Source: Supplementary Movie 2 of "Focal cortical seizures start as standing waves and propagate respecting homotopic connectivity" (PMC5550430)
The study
The authors block GABA-A receptors in a small region of primary visual cortex (V1) of awake, head-fixed transgenic mice, using a picrotoxin pipette placed in medial V1. They record the local field potential and image the surface of the left cortex in widefield, to compare epileptiform activity with the map of visual space.

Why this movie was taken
It shows example seizures (prolonged events); a companion movie shows brief interictal events. Excitatory neurons express a calcium sensor (GCaMP3 or GCaMP6f; which animal has which is not stated). Each row is one mouse. The left column is its retinotopic map (colour = preferred horizontal position; V1 and the latero-medial area LM labelled). The other four columns are four seizures, fluorescence change (ΔF/F) normalised to each event's own maximum, so brightness cannot be compared between events. The colour scale is not printed; brighter red to yellow presumably means higher signal. Dashed white lines are visual area contours. Shown at 35 frames/s, two times slower than real time; no clock or scale bar.

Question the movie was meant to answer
Where in the imaged cortex does calcium signal change during a seizure, how does the pattern change over time, and how similar is it between seizures and mice?

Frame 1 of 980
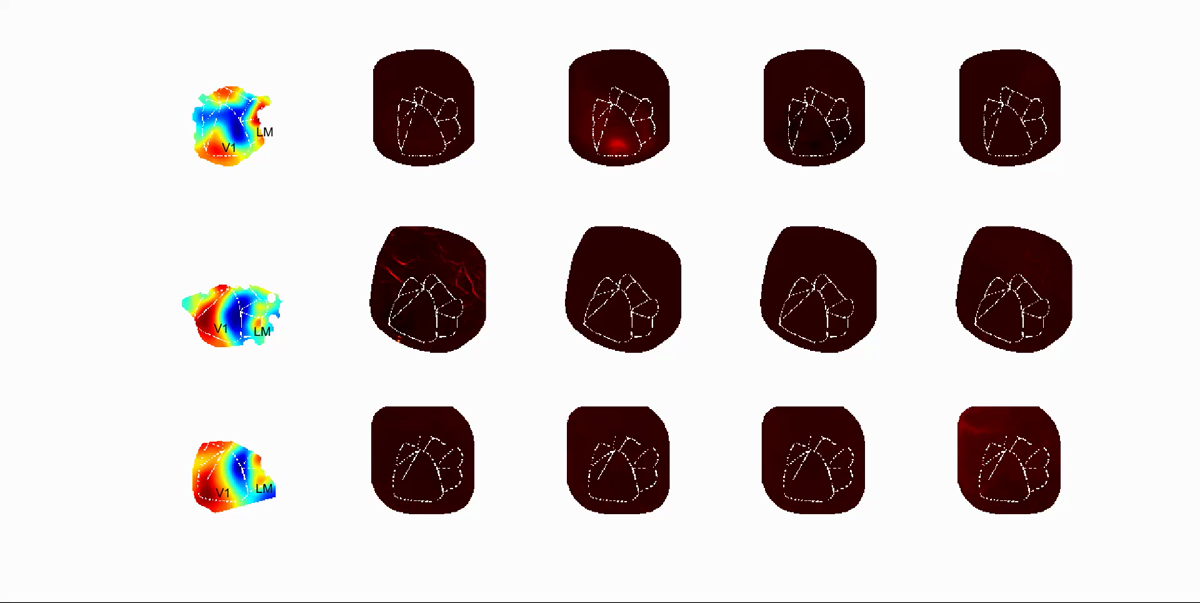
Excitatory neurons across the left dorsal cortex carry a GCaMP sensor, so ΔF/F reports their pooled, calcium-filtered spiking together with local neuropil. V1 holds a continuous map of visual space, and its axons project to the matching retinotopic positions in LM and the other higher areas, which project back. The maps show this order: horizontal preference runs smoothly across V1 and reverses near the LM border. Normally, GABA-A receptors on these neurons let interneurons stop recurrent excitation within milliseconds. Picrotoxin blocks that brake in a small part of medial V1, so the experiment asks whether runaway firing there stays local, spreads to neighbouring tissue, or follows long-range connections into areas whose inhibition should be largely intact.

Most of the twelve events are still near baseline, with V1 and the higher areas uniformly dim. In the first mouse's second event, neurons in posterior V1 are already active as a focal patch, with weaker signal on the medial side, probably early recruitment or a preceding discharge. In the third mouse's fourth event, signal is faintly raised anteromedially, outside the visual areas, perhaps from ongoing behaviour-related activity. The branching lines in the second mouse's first event follow vessel-like paths, so they probably reflect blood volume or brain movement rather than firing.

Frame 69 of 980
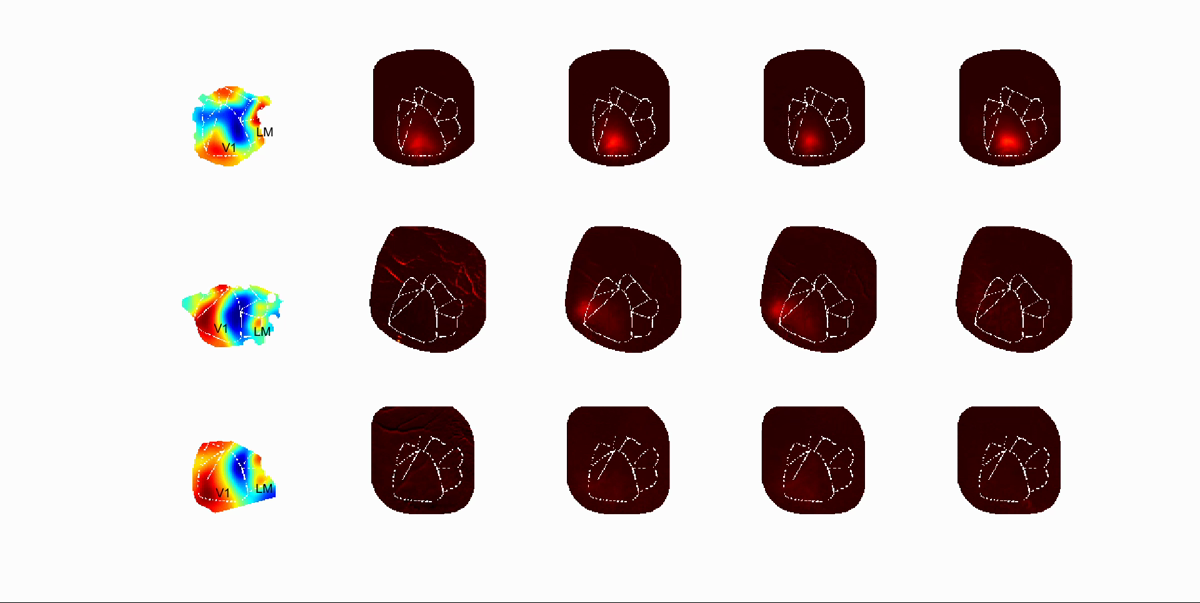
Neurons in the disinhibited focus fire brief synchronous bursts that end by themselves, and then the focus ignites again in all four events of the first mouse and two of the second. In the second mouse's first event, a large discharge fills medial V1 and crosses its medial border, then fades over roughly half a second. The first mouse's third event shows a smaller burst in posterior V1 with similar decay, and a fainter patch brightens in LM within the same 30 ms of real time. These look like interictal-type discharges: recurrent excitation recruits the patch, then potassium currents and synaptic depression probably stop it, while slow calcium and GCaMP kinetics stretch the tail. The early patch in the first mouse's second event also faded, so it was the tail of a preceding discharge.

All four of the first mouse's events now rise together in nearly the same posterior V1 patch, suggesting clips aligned to seizure onset and a fixed initiation site. LM shows no clear secondary focus in these new onsets, and the third mouse has barely begun.

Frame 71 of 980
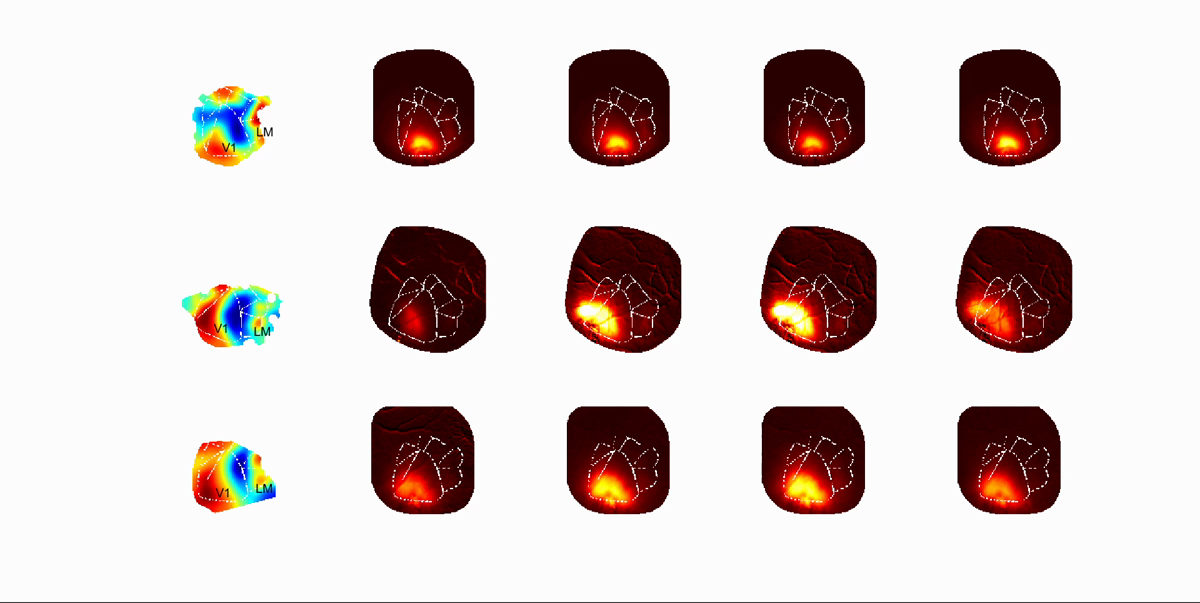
Disinhibited neurons now fire almost in unison in all twelve events, and the calcium signal jumps within two frames, about 30 ms of real time. All four of the third mouse's events go from near baseline to a broad posterior-medial V1 focus, supporting alignment to onset. The patches brighten nearly as a whole, which suits fast synaptic recruitment without GABA-A inhibition better than slow ictal wavefronts, which move at about 1 mm/s or less in rat slices [PMC8797236].

LM joins this first discharge. In all four of the first mouse's events, a faint patch appears inside LM, brighter than the lateral V1 that separates it from the intensifying posterior focus. Scattered light should fall off smoothly, so this favours drive through V1-to-LM axons. A weaker version appears in the second mouse's second and third events, where neurons just medial to V1 led and the discharge now also fills posteromedial V1.

The paired bright and dark vessel edges sharpening across the second mouse's cortex arise too fast for blood flow, favouring brain movement, perhaps a seizure-related jerk.

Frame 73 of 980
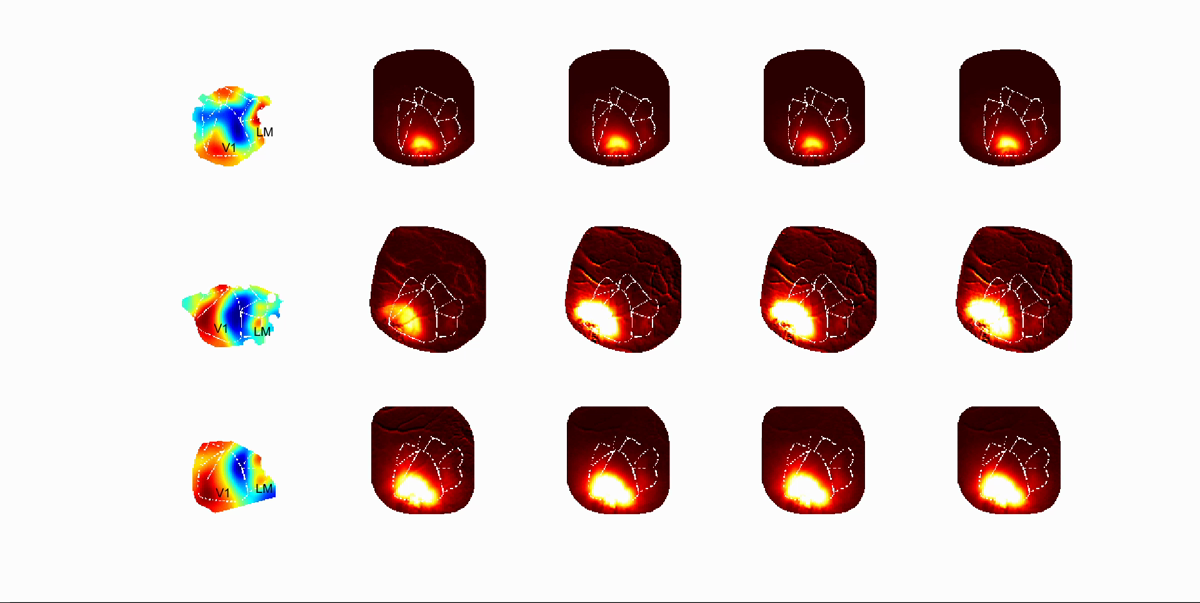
Recurrent excitation has recruited most of the disinhibited patch in the second and third mice, and within about 30 ms the signal exceeds the top of the display scale in seven of their eight events. In the third mouse, all four discharges fill nearly the same posterior-medial V1 territory and spill past its posterior border, so the same local circuit probably ignites each time. The second mouse's first event lags: its neurons began firing inside V1, and tissue just medial to the border has now joined. The medial lead in its second and third events is therefore not a fixed rule.

The first mouse's patch still brightens, but far less than in the previous step, so this discharge is nearing its peak.

Faint LM signal now accompanies the discharge in all three mice. In the first two it stays brighter than the lateral V1 beside it. In the third it only forms a shoulder on the slope of light around the focus, so there scattered light could explain it.

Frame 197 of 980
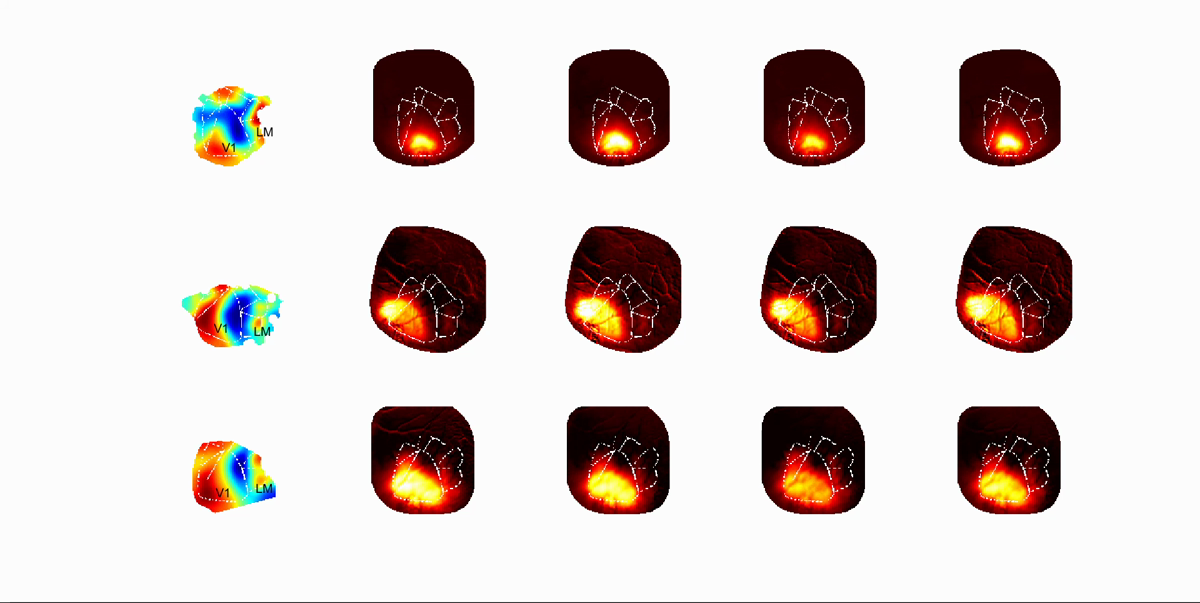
Excitatory neurons in the focus now fire in a fast rhythm instead of falling silent after one burst, so over about 1.8 s of real time these events become prolonged seizures. In the first mouse, the opening discharge faded within about 0.3 s, then the same posterior V1 patch re-ignited at shortening intervals, from about 0.4 s down to about 0.13 s, settling near 8 bursts per second. Bursts this close arrive before GCaMP calcium signals can decay, so they ride on a raised plateau. A smaller ripple at about 10–11 per second rides on the second mouse's plateau and emerges in the third mouse as its saturated signal falls.

In the second and third mice, the intense first discharge relaxes to a lower plateau, and in most events the strongly active area shrinks. In the second mouse, a hot spot persists at V1's medial border, with only faint signal over LM. Intact inhibition beyond the focus may limit recruitment there.

Cortex around the focus darkens over the last second, most clearly in the third mouse. This could be surround inhibition, but increased blood volume absorbing light fits the delay too, and would also lower the plateau.

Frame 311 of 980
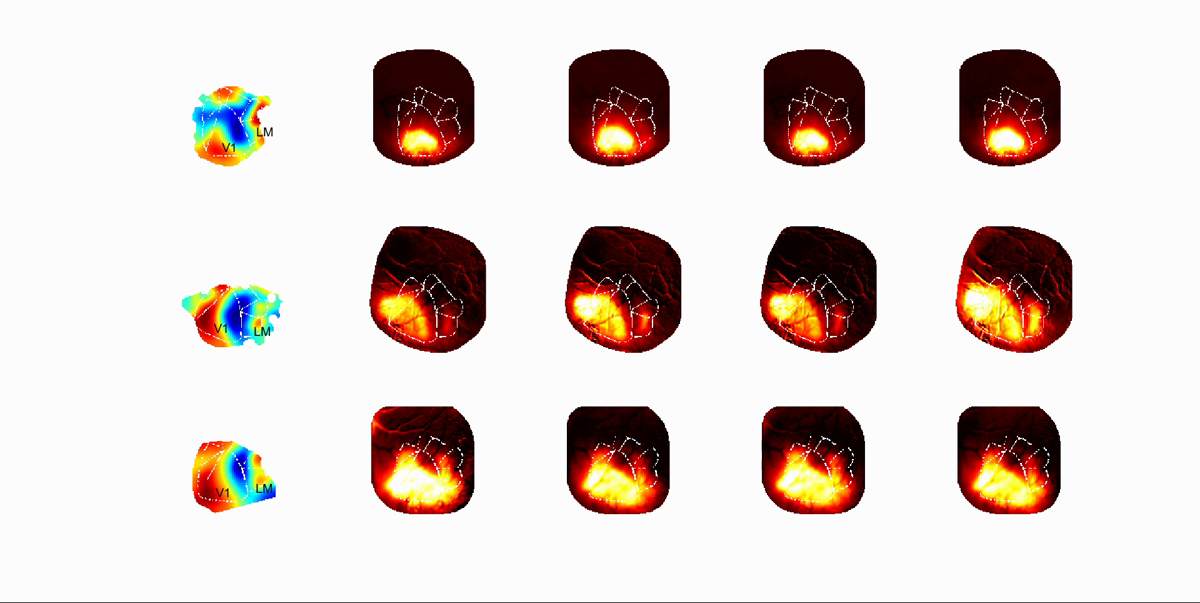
Excitatory neurons in LM are now firing strongly enough to form a second focus, most clearly in the second mouse's fourth event. Over about 1.6 s of real time, LM's faint signal grows into a bright patch separated from active V1 by a dimmer strip along their shared border. Events two and three build weaker patches at a similar site, while the first shows little. The gap argues for synaptic drive through V1-to-LM axons. On this mouse's map, the patch sits where LM's horizontal preference comes closest to that of the focus, and the dim strip covers the opposite end of the map, so spread follows visual-field position.

LM's ripple follows V1's at about 10–11 per second and within roughly 10 ms, so the two areas fire almost together rather than as a wave crossing the strip.

In the third mouse, the plateau climbs again, signal extends laterally into LM and grows on V1's medial border, but anterior V1, which also prefers the opposite end of the map, stays darker. The first mouse's focus brightens and enlarges within posterior V1 without a sustained LM focus.

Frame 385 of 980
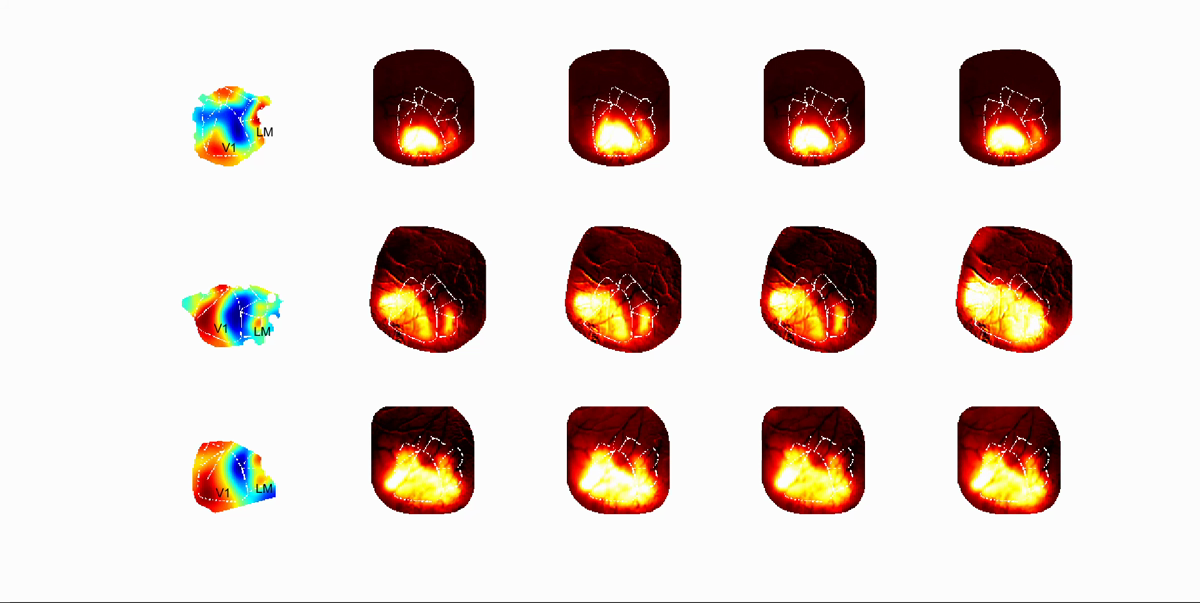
Excitatory drive from V1 now recruits LM in more seizures, and in one the two foci merge. In the second mouse's first event, where LM had shown little, a distinct patch grows over about 1 s of real time at the site used in events two and three, whose patches also strengthen. Part of the earlier difference was therefore timing. In all four of the first mouse's events, LM overtakes the strip beside it and becomes a separate patch, strongest in the second. Its position has nearly the same horizontal preference as the focus, so matched spread recurs in a second animal.

In the second mouse's fourth event, LM fires first, then the strip along the V1–LM border fills, starting posteriorly, within roughly half a second. This order suggests a long-range jump followed by slower local spread, perhaps as inhibition there weakens under drive from both sides. The strip stays dimmer in events one to three.

In the third mouse, LM signal strengthens and extends forward, a patch on V1's medial border outside the original focus grows into the brightest site in all four events, and a wedge of anterior V1 remains dark.

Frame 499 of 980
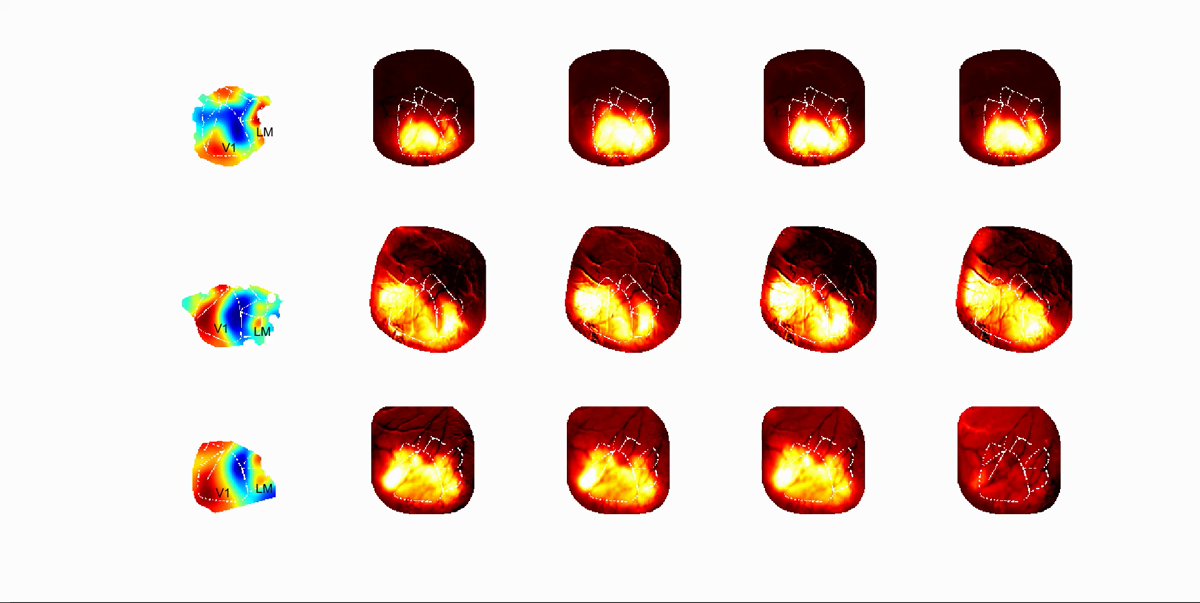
The first seizure has now ended, after its rhythm slowed: in the third mouse's fourth event, bursts shared by V1 and LM spread out from more than 10 per second to about 4.5 per second, then the last one decays in both areas together. Signal falls to roughly the level of surrounding cortex within about half a second of real time, close to the sensor's decay. LM does not outlast V1, so it was probably sustained by V1 drive, or both share a stopping mechanism such as potassium currents or synaptic depression. A dark streak left in medial V1, inside the original focus, could be blood absorption. The mouse's other three events continue, so duration varies.

Elsewhere recruitment grows. In the second mouse's first and third events, the V1–LM strip fills from its posterior end, as in event four; event two lags, still dim anteriorly. This repeats the jump-then-local-spread sequence. The first mouse does the same: LM strengthens in all four events while the strip lags, and the strip catches up first in event two. Its bursts continue at about 8–9 per second in V1 and LM together.

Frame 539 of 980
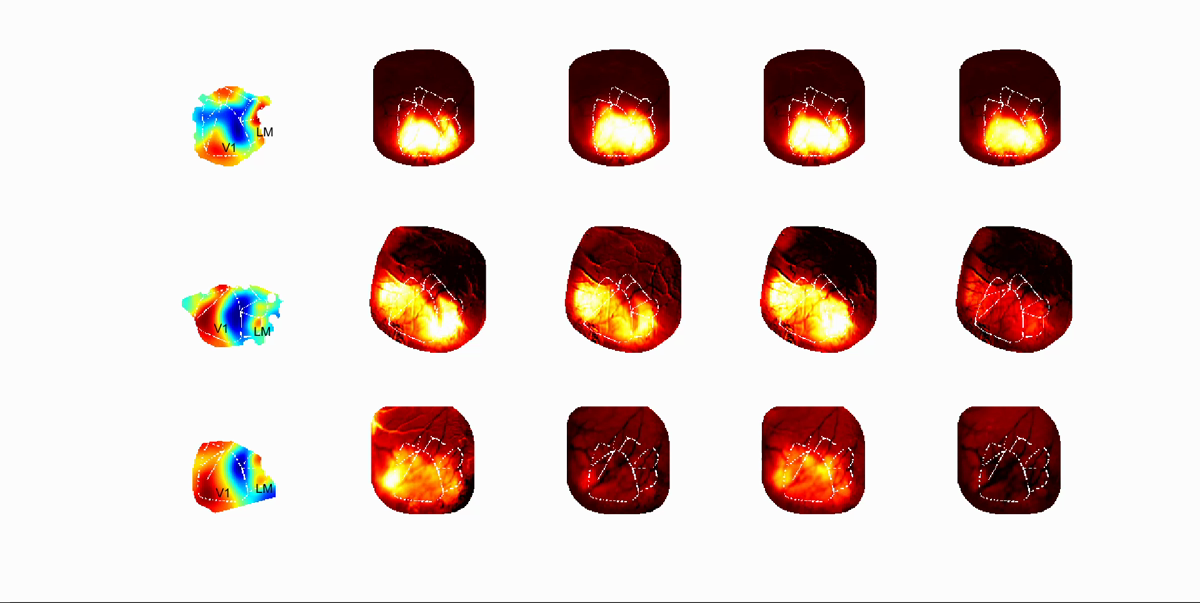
Neurons in V1 and LM now switch off together in one more seizure, while others fire in shared bursts separated by longer pauses. In the third mouse's second event, the rhythm had slowed to about 4–5 bursts per second; after a last burst, signal falls across both areas and is near background in about half a second of real time. The patch on V1's medial border fades last, but it was the brightest site before the fall and lies outside the original focus, so this need not mark where the seizure was driven. In the second mouse's fourth event, V1, strip and LM fall together within about 0.3 s, yet stay well above baseline, so this could be a pause.

In the third mouse's first event, both areas dim, re-ignite across nearly the whole territory, then dim again about 0.4 s later; its third event does much the same. This resembles late clonic bursting, with potassium currents or synaptic depression probably imposing each pause. A dip alone thus does not mark the end. V1 left darker than surrounding cortex could reflect blood absorption or post-seizure silence.

The first mouse keeps bursting at about 8 per second, as LM strengthens.

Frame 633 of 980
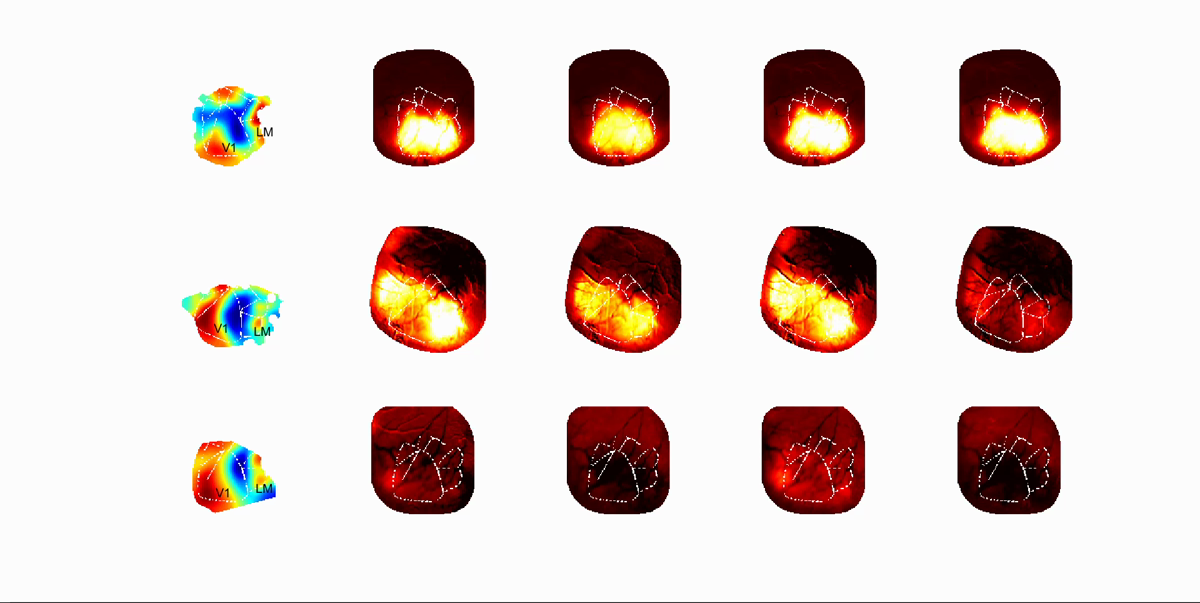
The third mouse's last two seizures now fail to re-ignite, after their bursts slowed to two or three per second. In its first and third events, neurons in both areas burst again, and the anterior V1 wedge that had long stayed dark now fires with them. Signal then falls toward background, with the late-recruited patch on V1's medial border fading last. Its second and fourth events stay dark, so those had truly ended.

In the second mouse's fourth event, V1, the strip and LM re-ignite within about 0.1 s of real time, and signal now also extends forward along medial cortex. In the following bursts, the patch at V1's medial border and LM stay brightest while central V1 rises and falls with them at a lower level; weaker firing there or blood absorption could explain that. All then dim together again, so this may be another pause.

The second mouse's second event has now filled its strip, completing the sequence seen in its other events. The first mouse's bursting slows slightly, to about 7–8 per second, with active V1 and LM merged across the strip.

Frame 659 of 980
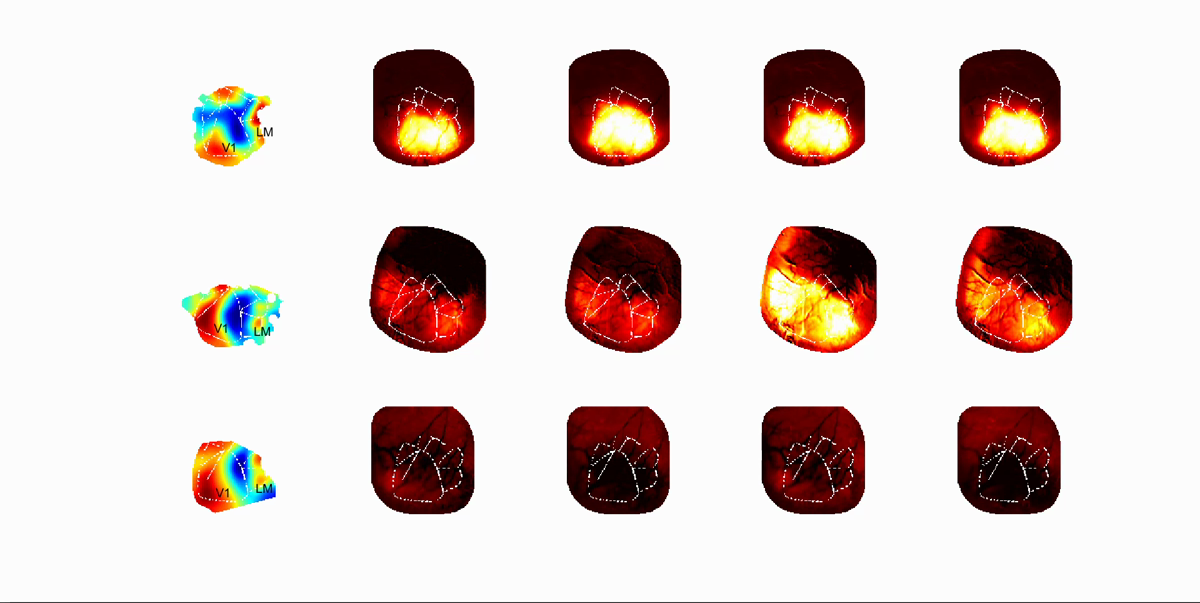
Neurons in the second mouse's remaining seizures now leave longer and deeper gaps between bursts, the slowing first seen in the third mouse. These events had been rippling all along, first at about 10–11 per second and then at about 5–8. Over about 0.4 s of real time, activity in its first and second events falls across V1, the strip and LM, while the third event dips and then re-ignites all three within roughly 0.1 s. Its fourth event also re-ignites almost as a whole and fades again, confirming that the earlier dimming was a pause; medial cortex in front of V1 takes part strongly. Fast shared recruitment suggests that V1 and LM are now coupled, with potassium currents or synaptic depression probably setting the gaps.

Central V1 rises and falls with medial cortex and LM but at a lower level, so it is a full member of these bursts; weaker firing or blood absorption could lower its signal.

The third mouse's last glow, on V1's medial border, fades without another burst, so events one and three have probably ended. The first mouse keeps bursting at about 7 per second.

